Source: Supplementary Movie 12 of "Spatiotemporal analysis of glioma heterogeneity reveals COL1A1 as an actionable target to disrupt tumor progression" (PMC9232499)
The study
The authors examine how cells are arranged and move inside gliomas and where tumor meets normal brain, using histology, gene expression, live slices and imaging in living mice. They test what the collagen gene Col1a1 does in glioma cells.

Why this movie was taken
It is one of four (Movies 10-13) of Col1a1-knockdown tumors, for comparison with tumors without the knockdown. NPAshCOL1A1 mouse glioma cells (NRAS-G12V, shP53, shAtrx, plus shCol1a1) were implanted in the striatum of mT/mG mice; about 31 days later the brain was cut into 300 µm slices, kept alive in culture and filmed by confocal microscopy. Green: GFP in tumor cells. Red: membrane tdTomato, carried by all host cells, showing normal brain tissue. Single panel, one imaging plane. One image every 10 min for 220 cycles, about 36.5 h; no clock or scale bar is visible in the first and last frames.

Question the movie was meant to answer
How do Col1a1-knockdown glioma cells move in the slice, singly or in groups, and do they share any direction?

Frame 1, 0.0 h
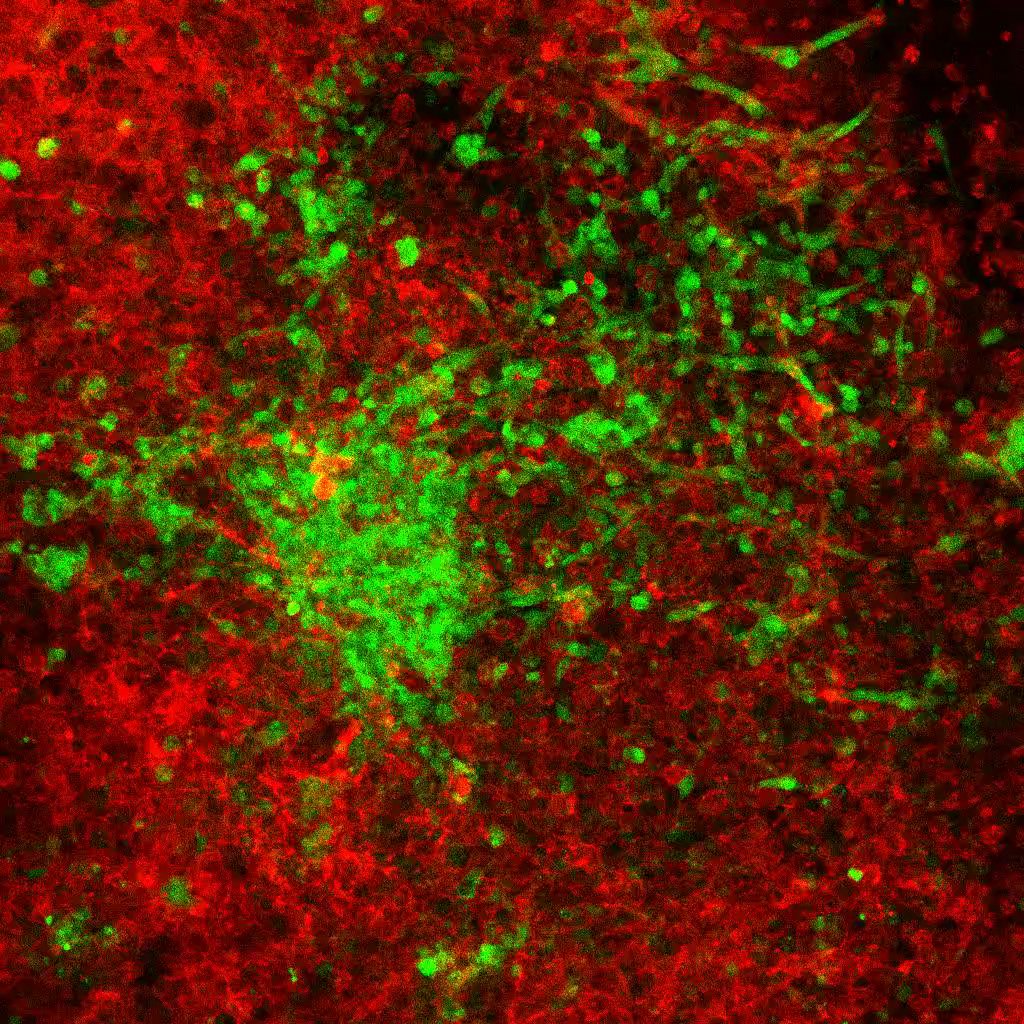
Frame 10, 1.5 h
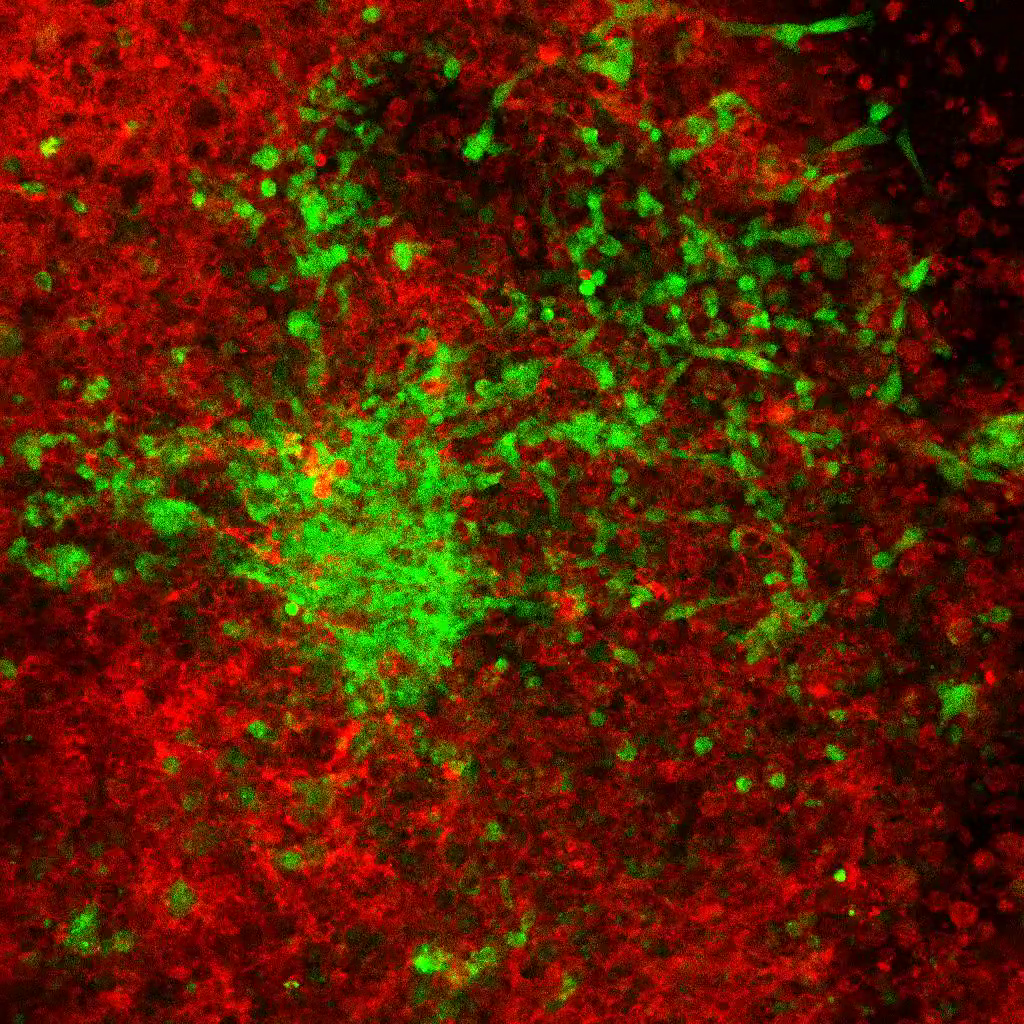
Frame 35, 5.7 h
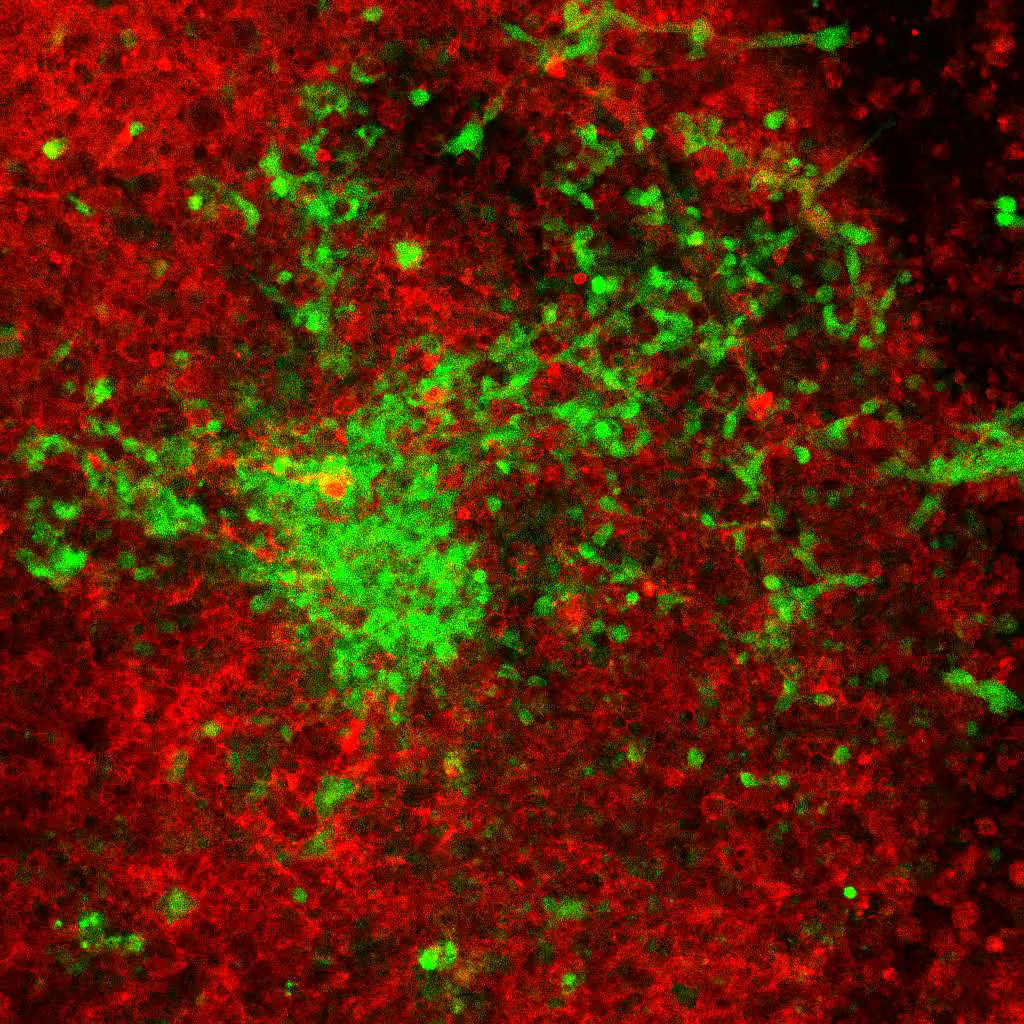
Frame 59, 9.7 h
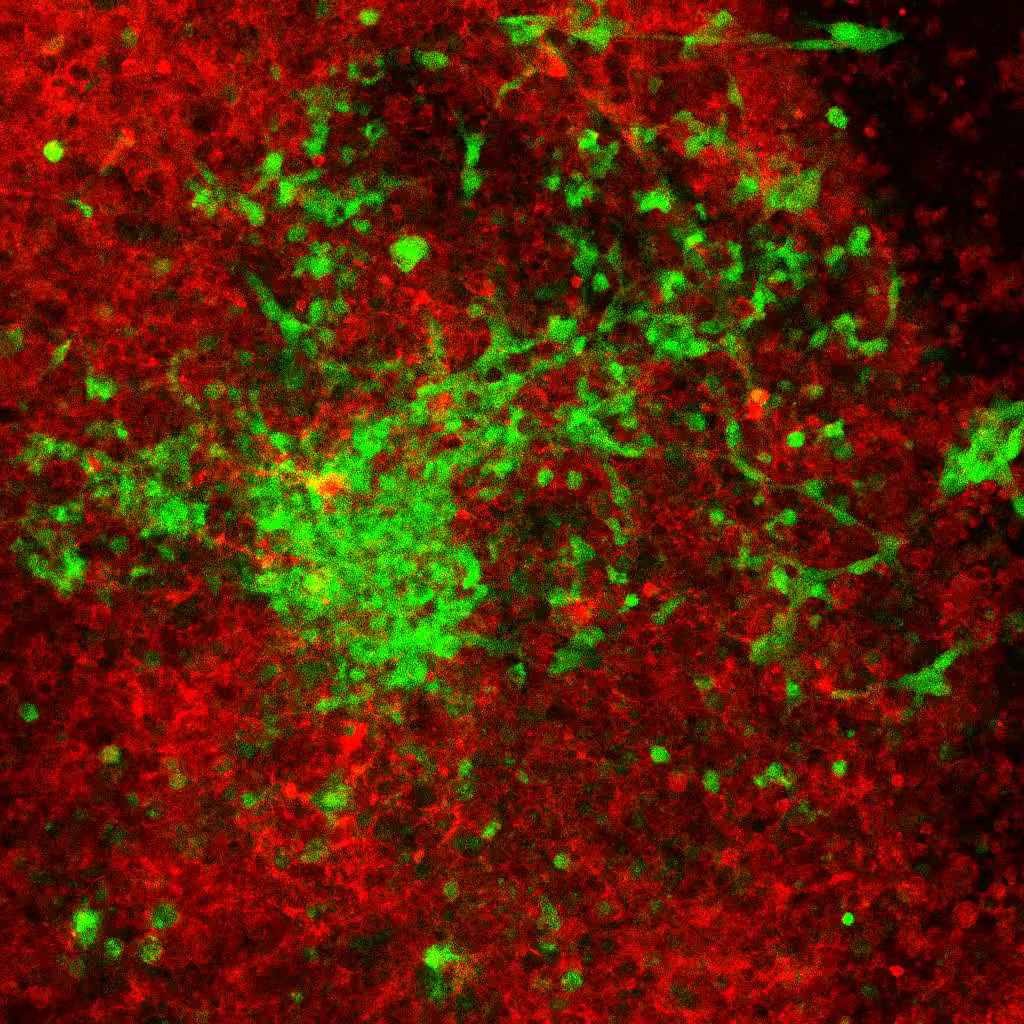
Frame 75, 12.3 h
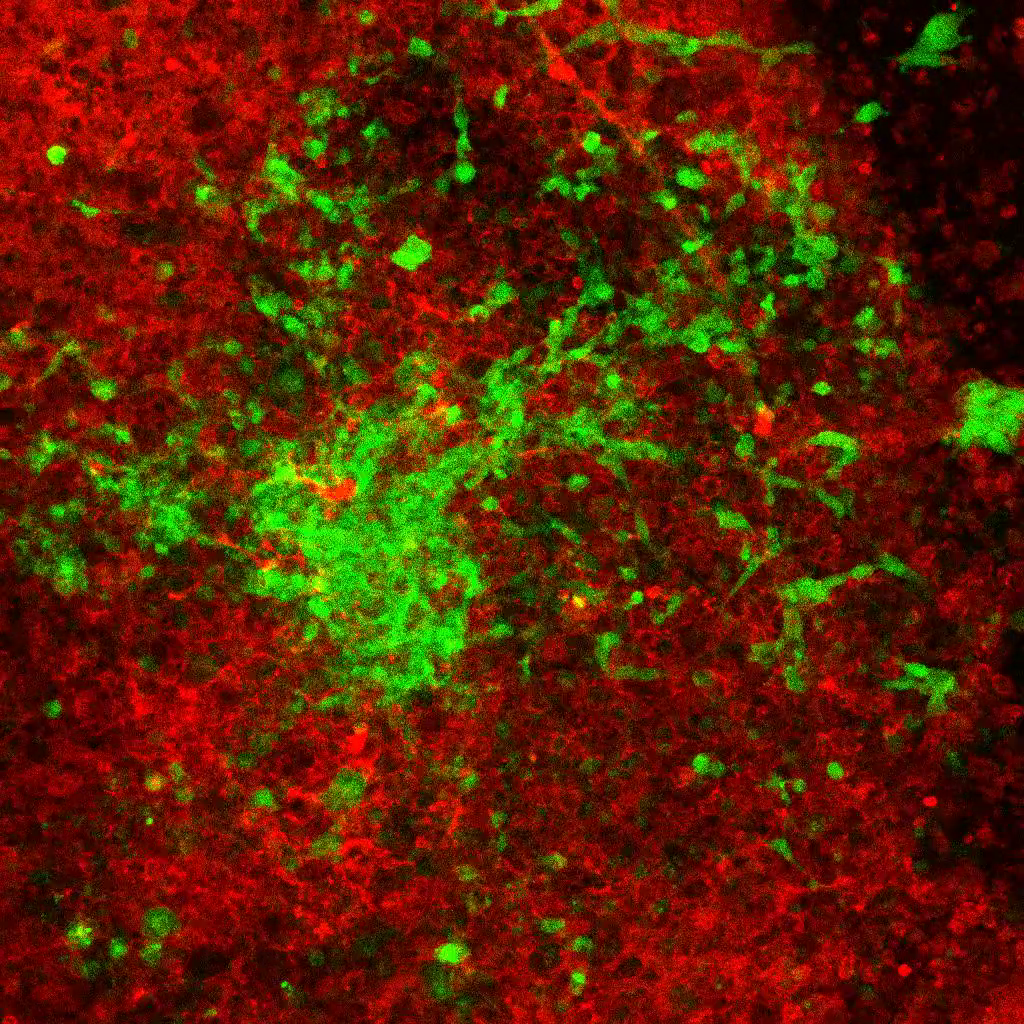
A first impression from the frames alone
An evenly scattered tumor population coarsens into a few structures with cleared tissue between them. Seen: early on (0-6 h) this zone holds many separate, mostly rounded GFP-positive cells. By 30-36.5 h most GFP signal lies in a few structures: the lined host structure, a loop or ring beside the core, the margin cluster and the compact mass, with wide host tissue between them holding few cells. Notes 6-10 describe single merges and losses as reversible, but the sheets suggest a net drift toward fewer, larger assemblies. Inference: random motility plus adhesion or contraction (coarsening), or capture by host guides, could do this without any shared direction. That would be collective order the directional measure (about 0.04) cannot detect. Alternatives: a focal shift, loss or death of faint cells, or movement out of the plane.

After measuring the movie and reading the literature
Scattered tumor cells thin out, not clump
In one region of this brain-slice movie the visible tumor cells become about one sixth fewer and somewhat more isolated, but they do not end up in fewer, larger groups over 36 hours; why the tissue looks cleared was not settled.

No z-stack accompanies this movie, so the decisive test, whether missing cells lie just outside the plane, cannot be run. What can be tested goes against net coarsening.

In one zone between core and margin, cell-like blobs fall from 114 to 95 and GFP becomes somewhat more uneven. That part of the reader's description is real. But the cells do not end in fewer, larger assemblies. In 4 of 4 placements of the zone, the share of area in the five largest patches rises until about 20 hours and then falls back. Short-range clustering does not rise (1.09 to 0.95), and the isolated fraction grows from 0.31 to 0.49. The same measures respond clearly to synthetic coarsening of 40-60%, though barely to 20%, so a weak effect cannot be excluded. At a bright threshold patch number does fall, 63 to 52, which favors the reader. Tracks ending beside another cell (258) match tracks starting beside one (249), but this test could miss a net change of about 20 cells.

Why does the tissue look cleared? Seen: intermediate-contrast blobs halve while bright and faintest ones stay level; host texture loses its match with frame 1 in 8 of 8 blocks; the straight red line appears mainly after frame 100 while green along its path starts at 51 and ends at 58. Inferred: a vessel coming into plane in a settling slice, plus some real thinning. Against this, simulated loss of the faintest cells does not reproduce the movie, fade-ins exceed fade-outs, and tumor blocks in other movies decorrelate too. Green beside the line relative to its flanks rises for a time, from 1.21 to 1.64, before returning to 1.27, so some local capture is possible. The cause remains untested.

Movies 10, 11 and 13 are tiles of one field. There, Movie 13's tumor zone does move toward fewer patches and closer spacing, but while cells are lost and the image dims; Movie 10's spacing is flat; control Movie 5's scattered zone fills in.

The paper shows this field in Fig. S33, labelled Movie #13, as a swarm without a time course of clustering. Figure labels and posted files disagree in 4 of 4 knockdown movies, judged by eye. The nearest related work covers assembly and disassembly in culture, modelled clusters, and slices imaged with z-stacks and relaxation correction.

The net coarsening is rejected as proposed; a transient assembly is possible but weakly supported.

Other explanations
1. Net 36 h coarsening by adhesion or contraction: about 7%. For: fewer patches at the bright threshold, unevenness stays above start, Movie 13 shift. Against: share reverses in 4 of 4 placements, pair correlation does not rise, isolated fraction rises. Mechanism untested.
2. Transient assembly for about 20 h, then break-up: about 15%. For: the rise and reversal. Against: one zone; host tissue in view changes over the same hours; patch area depends on overlap and brightness.
3. Capture by host guides as the cause of clearing: about 12%. For: a green strand persists for hours; green beside the red line relative to its flanks rises from 1.21 (51.5/42.4) to 1.64 (55.7/34.0) at frame 151, and the cross-profile shows a tighter green band late. Against: the ratio returns to 1.27 at frame 211, and green on the path rises little while red contrast triples. Not excluded locally.
4. Death or dimming of cells: about 25%, overlapping with the best explanation. For: intermediate-contrast blobs halve; zone mean GFP falls 24.5 to 20.2 at frame 181, then 22.5. Against: whole-frame GFP 36.6 to 38.3. Debris was not scored.
5. Bleaching or display change: unlikely; red mean 90 to 92. Saturated green pixels rise from 0.2% to 0.6%.

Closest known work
Nearest opened: PMC9232499 (source; passages and S30-S33): the same field, as a swarm with neighbor maps without a time axis. Left as new: only a time course of spacing, which shows no net coarsening.
PMC11095212 (opened, passages): same group; NPA glioma oncostreams form and come apart in culture, and cells cluster densely without laminin. Differs: dish culture and drug or enzyme treatment.
PMC7244185 (opened, passages): model with cluster-size statistics; elongated cells form clusters moving together, round cells show no organization. Differs: simulation.
PMC6818150 (opened, passages): glioma cells associate with vessels in brain slices; it projects z-stacks and registers stage drift and tissue relaxation. Differs: other cells, added to normal slices.
PMC6503361 and PMC7675981 (search abstracts only, not opened): migration to axon bundles and perivascular areas in slices; contractility-driven nodules in mesothelioma culture.

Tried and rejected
Global drift correction (about 10 px) did not align late frames in the overlay, so a check shifted the zone instead. Fixed thresholds disagree on patch counts, so a rank threshold and blob positions were added. First-versus-last comparison alone was rejected because several measures rise and then reverse. Treating Movies 10, 11 and 13 as three repeats was rejected after registration; a first registration attempt with templates outside the overlap had failed. Late block shifts in a check often hit the search limit, so only the low match is used, not the shift. The tracker cannot tell a true merge from a crossing and has little power for a net change of about 20 cells.

